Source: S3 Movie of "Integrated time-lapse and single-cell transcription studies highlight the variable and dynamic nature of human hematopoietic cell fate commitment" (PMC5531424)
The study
The authors isolate CD34+ cells from human umbilical cord blood, culture them with early-acting cytokines (FLT3, SCF, TPO, IL3), and combine single-cell gene expression measurements with time-lapse tracking of cell shape and division in single clones.

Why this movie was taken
It is one of three example clones chosen to illustrate how cell shape behaves over time. The paper scores two shapes: polarised (lamellipodia, with a protrusion called a uropod at the opposite end) and round. One panel shows one square PDMS microwell (nominally 125 µm wide, 60 µm deep) with cells descended from a single founder. Phase contrast, 20X, no fluorescent marker; no drug treatment is mentioned for this clone. The red printed clock gives hours, apparently since the start of culture, and runs from 61.1 to 81.0 h. Images were acquired every minute, but the file has about 384 distinct frames, so about 3 min per distinct frame (our estimate). No scale bar.

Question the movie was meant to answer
What shape does each cell of the clone have over this period, and does it stay the same or change?

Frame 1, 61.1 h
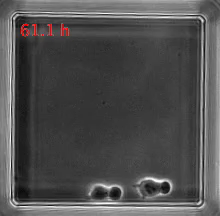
The clone descends from one human cord blood CD34+ cell, a blood stem or progenitor cell kept alive and pushed into cycle by FLT3 ligand, SCF, TPO and IL3. The microwell confines the descendants, so they can be followed together as a family. In other motile leukocytes and progenitors, polarity comes from actin polymerisation pushing out a lamellipodium at the front while actomyosin contracts the rear into a uropod; a round cell lacks this front-rear axis. The experiment asks which shape each relative adopts and whether it keeps it, since shape may report a fate choice that is still unsettled.

At 61.1 h the clone probably consists of two cells, both polarised, resting near one wall. The clearer one spreads a thin, ruffled front with fine spikes, holds its dense body, probably including the nucleus, behind it, and narrows through a neck into a compact knob that fits a uropod. At roughly 20 µm long by the nominal well width, it is well stretched. Its neighbour is also two-lobed, but its front is less obvious and its lobes are nearly equal, so it could instead be two round cells touching or a late division. Without a nuclear marker, only later movement will show whether its lobes travel as one cell.

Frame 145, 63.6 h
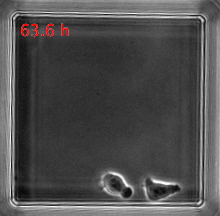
One cell repeatedly loses and rebuilds its front-rear axis, while the other stays polarised throughout. The neighbour with the ambiguous lobes rounds into a single sphere by 61.6 h and the count stays at two, so it was one polarised cell, not two touching cells or a late division.

That sphere stays at the wall while its polarised relative presses on it, uropod against it, around 62.0 h, then pushes out spikes and polarises just before 62.2 h. It is round again at 62.7 h, elongates briefly at 63.0 h, rounds once more and spreads by 63.6 h into a wedge with a broad edge and tapering tail. The two can be followed through their contact without a swap, so all these switches belong to one cell. These rounds are probably not mitotic, since each ends without a division. The collapse at 62.7 h takes only about 2-4 minutes, which suggests rearrangement of existing actin and myosin, probably a shift in the balance between Rac-driven protrusion and Rho-driven contraction known from T cells (PMC2808253), rather than a new gene programme.

The persistently polarised cell keeps its knob-like uropod while swinging its axis around, so it can steer without dismantling polarity.

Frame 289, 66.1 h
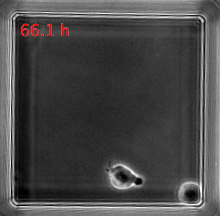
Both relatives now switch shape, so the steadier cell is not fixed in its polarised state, as "persistently polarised" suggested. From 63.6 to 64.5 h it travels about 30 µm with its spiky ruffled end leading and the knob trailing, which supports reading the knob as a uropod. It then loses the knob by 64.9 h, is a sphere from about 65.2 h except for a brief elongation at 65.8 h, and has a front and uropod again by 66.1 h.

The other cell leaves the wall polarised at about 63.8 h but is a smooth sphere by 64.1 h. It makes only brief protrusions at 64.6 h, settles in the corner, and at 65.7 h stretches out along the wall for a few minutes before rounding by 65.8 h. It then returns to the corner, still round, at 66.1 h. The cells approach but do not pass each other, so the cell now migrating is the steadier one.

The count stays at two, so neither rounding ended in division. The relatives switch mostly out of step under the same cytokines, so the trigger probably lies inside each cell, in its actomyosin balance, though wall contact could contribute.

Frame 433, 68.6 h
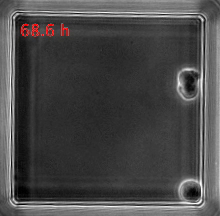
The two relatives now diverge: one keeps migrating and switching shape, while the other stays a sphere in its corner from 66.1 to 68.6 h. The mobile cell turns its front and covers about 80 µm between 66.5 and 67.4 h, roughly 1.6 µm/min, with its uropod trailing, so its polarity is driving migration. After reaching the wall it turns, then becomes a sphere with a few small protrusions at 67.7-67.8 h. It has a front and rear again by 67.9 h, heading away from the wall. By 68.6 h it is back at the wall, two-lobed but without a neat knob. Wall contact may help collapse the axis, but does not always do so.

The corner cell stays round far longer than in its earlier rounds, shifting only a few micrometres and showing at most a tiny, short-lived nub. About 2.5 h is long for ordinary mitotic rounding, and it has not divided. It has probably settled into a low-protrusion, non-migratory state. Whether this marks a lasting fate difference cannot be told yet.

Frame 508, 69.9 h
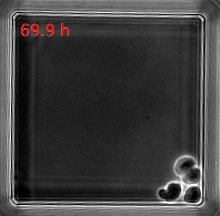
Both relatives divide within about 45 minutes of each other, taking the clone from two cells to four. The long-rounded corner cell splits at 69.2 h, within about 2 minutes, into two similar-sized daughters pressed along a flat boundary. That corrects my reading of it as settled into a non-migratory state: its rounding ended in mitosis, though nearly 3.5 h is long, so it probably rounded well before M phase.

The mobile cell loses its lobes by 68.8 h, keeps small ragged protrusions until about 69.2 h, and is then a clear sphere until 69.9 h, when it splits into two overlapping daughters. Its last 40 minutes of smooth rounding fit ordinary mitosis, when cortical actomyosin stiffens the cell. The sphere still shifts about 35 µm along the wall from 69.0 to 69.7 h, perhaps passively.

The corner daughters already differ at 69.9 h: one, probably polarised, has a knob, while its sister is compact. The near-synchrony suggests the founder's daughters inherited similar cell-cycle timing.

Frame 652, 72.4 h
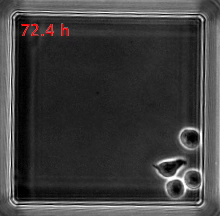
The clone now certainly has four cells, and its daughters start out mostly round, polarising only briefly and not together for long. By 70.4 h the two overlapping bodies have separated into distinct, similar-sized cells, confirming that the mobile cell divided. The knobbed corner daughter is compact again within minutes. Around 70.4-70.6 h both of the mobile cell's daughters briefly draw out a tip or tail, and all four are round by 70.8 h. Fresh from division, they are unlikely to be preparing for mitosis, so roundness here is probably a low-protrusion interphase state.

One daughter of the mobile cell elongates with a fine spike at 71.2 h, for only a few minutes. All four are round again at 72.0 h. Just after 72.1 h a daughter of the corner cell stretches along the side wall, squeezes up between its relatives and the wall, and then turns toward the open well. By 72.4 h it is about 22 µm long with a pointed front and a knob-like uropod behind.

Its passage pushes the uppermost sphere about 15 µm along the wall. Daughters of both mothers thus retain the ability to switch shape, with no lasting difference yet.

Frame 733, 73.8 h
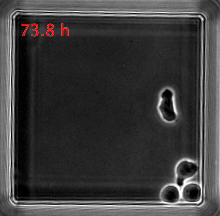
The four daughters now split into two polarised, motile cells and two round ones, a few hours after division. The drawn-out cell first loses its axis, so all four are spheres at 72.9 h. By 73.1 h it has rebuilt a neck and knob, and a round relative in the corner has drawn out a pointed end; both are clearly polarised by 73.3 h. Unlike the brief episodes noted before, two cells are now polarised together, over about 40 minutes.

The first, a daughter of the corner cell, leaves its relatives at roughly 1 µm/min with its knob trailing, again fitting a contractile uropod. Near 73.7 h its body bends round while the knob persists, and by 73.8 h the knob lies on the opposite side, so it turns rather than rebuilding its axis. The second, most likely a daughter of the mobile cell, slides beneath a round relative, then crosses back over the round pair, leaving its tail wedged between them by 73.8 h.

Shared cytokines and crowding thus allow both shapes at once. By position, each division has so far given one polarised and one round daughter, so the split falls between sisters rather than between the two lineages. It could still be transient switching rather than a fate split.

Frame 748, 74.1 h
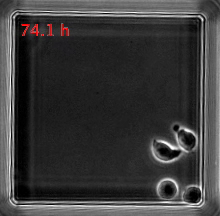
The two polarised relatives keep a front-rear axis and steer with it, while the other two stay round, so the two-and-two split has now lasted about 50 minutes. The upper cell comes back toward its relatives at roughly 1.5 µm/min with its narrow lobe trailing. That lobe is therefore a working uropod, and the cell has reversed its direction of travel.

The lower polarised cell draws its tail out of the gap between the round pair and climbs the wall until it meets its returning relative front to front just before 74.0 h. Within about 2 minutes its front swings off the wall, and by 74.1 h it has a broad, curved front facing the open well and a tapered rear at the wall side. The timing fits a turn triggered by contact, though the wall or internal repolarisation could contribute. Probably actin growth at the front was redirected while rear contraction continued. The upper cell keeps its axis through the same encounter.

The round cells move apart by a few micrometres without forming a front, perhaps passively. Roundness thus goes with little migration here, but lasting fate remains unknown.

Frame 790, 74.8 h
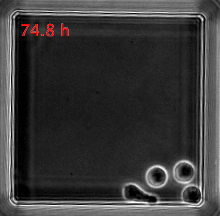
The two-and-two split breaks down: one polarised daughter loses its axis while its polarised relative pushes between the round pair, leaving one polarised and three round. The cell that had faced the open well folds its knob against its body by 74.2 h and is a sphere by 74.3 h. A collapse within about 10 minutes, away from the wall, again suggests actomyosin rearrangement, and it favours transient switching over a stable fate split.

The other cell keeps its knob trailing as it wedges between the round cells. Its body makes little headway from 74.4 to 74.6 h while it bends around the corner cell, then slips along the wall beneath the other and covers nearly 20 µm between 74.7 and 74.8 h. Rear contraction probably helps squeeze the bulky nucleus through.

The neighbours yield: one is lifted off the wall and the corner cell briefly deforms, yet neither builds a front. Contact and pushing are therefore not enough to polarise them here, and round cells can move passively.

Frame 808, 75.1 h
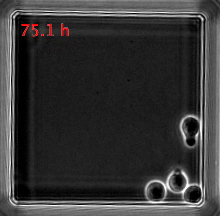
Polarity changes hands within the clone: the cell that had squeezed through rounds up just as a round relative builds a front and leaves. That relative is the cell that had faced the open well and collapsed at 74.3 h, so its roundness lasted only about half an hour, which further favours transient switching over a fate split. The squeezing cell still has a neck and uropod at the first 74.9 h view, but is a sphere about 3 minutes later, so its rear probably merged into the body as cortical tension evened out.

The relative near the side wall first grows a small knob, then migrates about 25-30 µm up the wall with that knob trailing. It pauses around 75.0 h to fan out a broad, spiky front, then narrows as body and uropod advance again. This fits actin-driven spreading followed by rear contraction.

The middle round cell shifts against the corner cell, becomes irregular, and by 75.1 h bears a small knob on its free side, either early polarity or a bleb. The corner cell stays round. Because these changes follow the earlier pushing within minutes, my view that contact did not polarise the neighbours needs softening: a delayed response remains possible.

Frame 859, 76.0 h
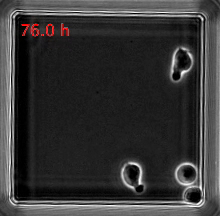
The clone returns to two polarised, migrating cells and two round ones, because the cell that had squeezed through and rounded up rebuilds its front-rear axis. Its first attempt fails: it pushes ragged protrusions away from its neighbours at 75.4 h but is a sphere at 75.5 and 75.7 h. It extends a similar ragged end along the wall by 75.9 h, then leaves with a knob-like uropod behind it, covering about 25-30 µm by 76.0 h, roughly 3 µm/min. Lasting polarity probably requires actin growth at the front to be joined by a contractile rear.

The upper cell stays polarised at every sampled time, leaving the wall, returning and moving off again while its uropod swings round, so it steers without dismantling its axis.

The middle cell's small knob is gone by 75.3 h and no migration follows, favouring a bleb or an aborted polarisation. It shifts to the side wall and stays largely round, like the corner cell. Rounding is thus reversible without division, again supporting transient switching.

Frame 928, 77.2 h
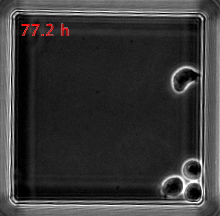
Both migrating daughters lose their front-rear axis within about half an hour of each other, leaving all four cells round before one repolarises. The lower cell turns back toward the round pair, stretching to three lobes with a fine spike by 76.2 h, but is a sphere at 76.4 h before clear contact, so touching its relatives was probably not needed for collapse. The upper cell climbs the wall at about 1.5 µm/min, uropod trailing, and rounds by 76.6 h after reaching the far corner.

The upper cell has a knob again by 77.0 h, then bends with a tapered end at the wall by 77.2 h, probably re-aiming its axis. The lower cell shows only small, ragged protrusions.

Both spheres shift roughly 10 µm between samples with no neighbour pushing them, so round cells can relocate by drift, wall interactions or unseen protrusions. The corner and side-wall cells stay round. No cell divides, so these roundings remain non-mitotic and again favour transient switching.

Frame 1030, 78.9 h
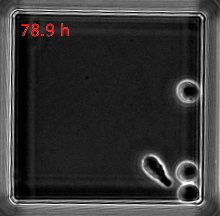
The shapes change hands again: the corner cell, essentially round for about 8 h, polarises and leaves, while the upper migrating cell rounds up. At 78.7 h the corner cell is still compact. At about 78.8 h it stretches along the wall beneath its relatives, and within minutes it has a spiky front and a knob behind. By 78.9 h it is about 25 µm long, its broad end toward the open well, and has moved roughly 30 µm in a little over 10 minutes, so a working front and uropod drive its departure. A very long round phase therefore need not lead to division.

Its passage lifts the lower round cell off the wall. That cell ends beside the side wall, while the former side-wall cell drops into the vacated corner. Both stay round, so being pushed does not polarise them here.

The upper cell climbs with its knob trailing and remains polarised near the far corner through 78.4 h. It is then a sphere within a few minutes, by about 78.5 h. It comes about 30 µm back down the wall, the last 20 µm or so while round, perhaps passively or through unseen protrusions.

Four cells remain, so transient switching is still favoured, though it is unequal among relatives.

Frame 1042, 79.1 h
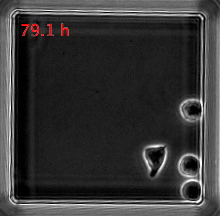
The newly polarised cell that left the corner keeps its front-rear axis and steers with it. At 79.0 h its leading edge is ragged with fine spikes, and a clear neck now sets off a knob at the rear, supporting my reading of front and uropod. Within minutes the ragged edge is lost and the body bends while the knob stays behind. By 79.1 h a broad front with one spike faces up the well, roughly 60° from its 79.0 h heading, and the rear tapers below. Its centre has moved less than 10 µm, so it mainly re-aims, probably by stopping actin growth on one side and starting it on another while the contractile rear persists.

The upper cell stays compact yet slides about 13 µm down the wall, steadily at roughly 1 µm/min, becoming slightly irregular against it. The cell now at the side wall moves the opposite way, a few micrometres off the new corner cell, so one shared current is unlikely to explain both; weak wall adhesion or unseen protrusions could. One polarised and three round cells remain.

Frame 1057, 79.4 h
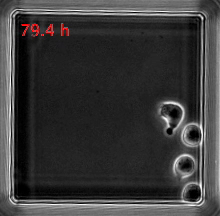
The polarised cell turns its re-aimed axis into migration, climbing about 30 µm past its round relative at roughly 2 µm/min with the knob trailing. The advance is uneven: around 79.3 h the body jumps about 15 µm between samples behind a ragged, spiky front. The cell then stretches while its uropod stays beside the round relative, before the rear catches up by 79.4 h. This fits actin-driven extension followed by rear contraction, perhaps with brief adhesion at the uropod. Its front now hooks toward the open well, so it is steering again.

The upper round cell slides about 20 µm down the wall, stalls as its relative passes, and moves back a few micrometres without building a front, so this close passage does not polarise it here.

The side-wall cell first presses against the corner cell, turns slightly angular and then leaves the wall with a thin edge or tail beneath it. This may be early polarity, but it has no clear front yet. The corner cell remains round.

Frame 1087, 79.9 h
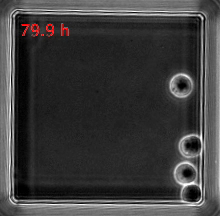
The clone returns to four round cells as its one polarised member loses its front-rear axis, again favouring transient switching. That cell first climbs about 35 µm in 20 minutes, with its uropod trailing throughout and its front swinging between the side wall and the open well, so it steers without dismantling the axis. At 79.8 h the front is ragged and hooked. About 5 minutes later the uropod is gone, the cell is a compact, pointed oval, and its body lies close to where the uropod had been. Probably front adhesions released and the cortex pulled the body rearward as rear tension evened out. It is a sphere by 79.9 h, several micrometres further back, perhaps by drift. No relative or wall touches it visibly, so contact was probably unnecessary; whether it will divide is unknown.

The side-wall cell loses its thin edge by 79.5 h and stays largely round against the corner cell, making early polarity unlikely. The round wall cell slides about 7 µm toward them, mostly late.

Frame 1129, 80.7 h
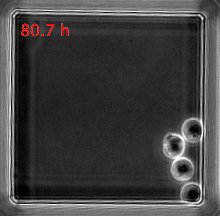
Polarity changes hands again: the round wall cell, compact for about 1.5 h, builds a front-rear axis within about 4 minutes, then loses it, leaving four essentially round cells. By 80.1 h it has a fine spike at its front and a knob-like uropod behind, before visibly touching the descending sphere, so contact was probably not needed to start polarity. They meet just after 80.1 h, and within a few minutes the front swings off the wall to face the open well, uropod trailing. Contact may help redirect it.

It stays polarised until about 80.6 h, then collapses within a few minutes. By 80.7 h it is compact with a ragged edge, its body about 5 µm from where its rear had been. This repeats the earlier rearward collapse and fits front release as cortical tension evens out.

The recently polarised upper cell slides about 24 µm as a sphere, is deflected to the wall at contact, then slides more slowly. The side-wall cell shifts slightly off the corner cell, and neither polarises. No cell divides, further favouring transient switching.

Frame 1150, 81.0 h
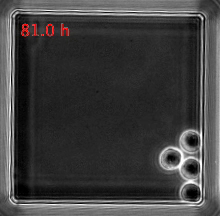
All four daughters end the movie round, so the clone closes in a shared low-polarity state that was reached gradually rather than set by division. The cell that had just collapsed smooths its ragged edge into a sphere by about 80.8 h, which fits the last protrusions retracting as cortical tension evens out.

The side-wall cell briefly turns angular around 80.8 h while touching two relatives, then is smooth again within minutes and lies against the wall, about 5 µm away. No front or uropod follows, so this was probably deformation by its neighbours or a weak, aborted protrusion. Near 81.0 h it shifts a few micrometres off the corner cell, and the two relatives above it shift with it, then all three mostly settle back. Touching spheres thus probably push one another passively, though an unseen protrusion could have started the shift.

The count stays at four. Over the movie, shape is a reversible state, used unequally. Two daughters, probably one from each division, polarised several times. A third stayed essentially round for about 8 h before migrating once. The present corner cell made only brief knobs or edges after its division. Whether that inequality foreshadows fate cannot be told from shape alone.

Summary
Each cell in this small CD34+ family can at least begin to polarise, and most build a front-rear axis, migrate with it and dismantle it. The front advances as a ruffled, spiky edge while the knob-like uropod trails. As in T cells, where Rac-driven actin growth extends the front and Rho signalling is needed for uropod extension and rear detachment (PMC2808253), actin growth probably drives the front and actomyosin contraction the rear.

Two polarised cells at 61.1 h switch shape mostly out of step, sometimes within 2-4 minutes and without dividing. From 66.1 h one stays round in a corner while the other migrates. Both then divide: the corner cell at 69.2 h, the mobile cell at 69.9 h. The four daughters are mostly round at first, with brief polarised episodes, one of them motile around 72.1-72.6 h, until two are motile together from 73.3 h. That split breaks down by 74.3 h. Polarity then passes among relatives, with up to two polarised at once. At 78.8 h the corner daughter, essentially round for about 8 h, polarises and migrates. All four are round at 79.9 h, one polarises briefly at 80.1-80.6 h, and all end round at 81.0 h. Roundness therefore has at least two contexts, division and a reversible interphase state.

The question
Shape changes repeatedly in both founder descendants and in several of the four daughters, so it is not a fixed property of most cells here. The movie answers this clearly for the clone. Individual cells can be followed through most contacts, with one short crossing at 73.1 h the least certain. The two polarised cells at 61.1 h, one migrating cell with three mostly round relatives at 75.1 h, one polarised with three round at 79.1 h, and four round at 81.0 h show the changing mix. Use is unequal: each division probably gave one daughter that polarised several times and one that was mostly round. Of the mostly round pair, one finally migrated after about 8 h, and the other, in the corner at the end, made only brief knobs or edges. Shape alone cannot show whether switching reflects an unsettled fate.

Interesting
1. The two sister divisions fall within about 45 minutes, although one cell was round for nearly 3.5 h and the other migrating until about an hour before. Cycle timing may be inherited independently of shape. One pair gives low confidence; many clones with a FUCCI cell-cycle reporter would test it.

2. Polarised cells collapse backward: at 79.8-79.9 h and 80.6-80.7 h the body ends near or behind its former uropod within a few minutes. Front adhesions may release before the rear lets go. Confidence is moderate for the displacement, low for the mechanism; imaging F-actin and myosin light chain, with ROCK inhibition, would test it.

3. Round cells travel without a visible front, such as about 13 µm along the wall around 79.0 h. A neighbour moved the opposite way, arguing against one shared current, but weak adhesion or fine protrusions remain possible. Confidence is moderate that they move, low on why; membrane-labelled 3D imaging with tracer beads would separate drift from active movement.

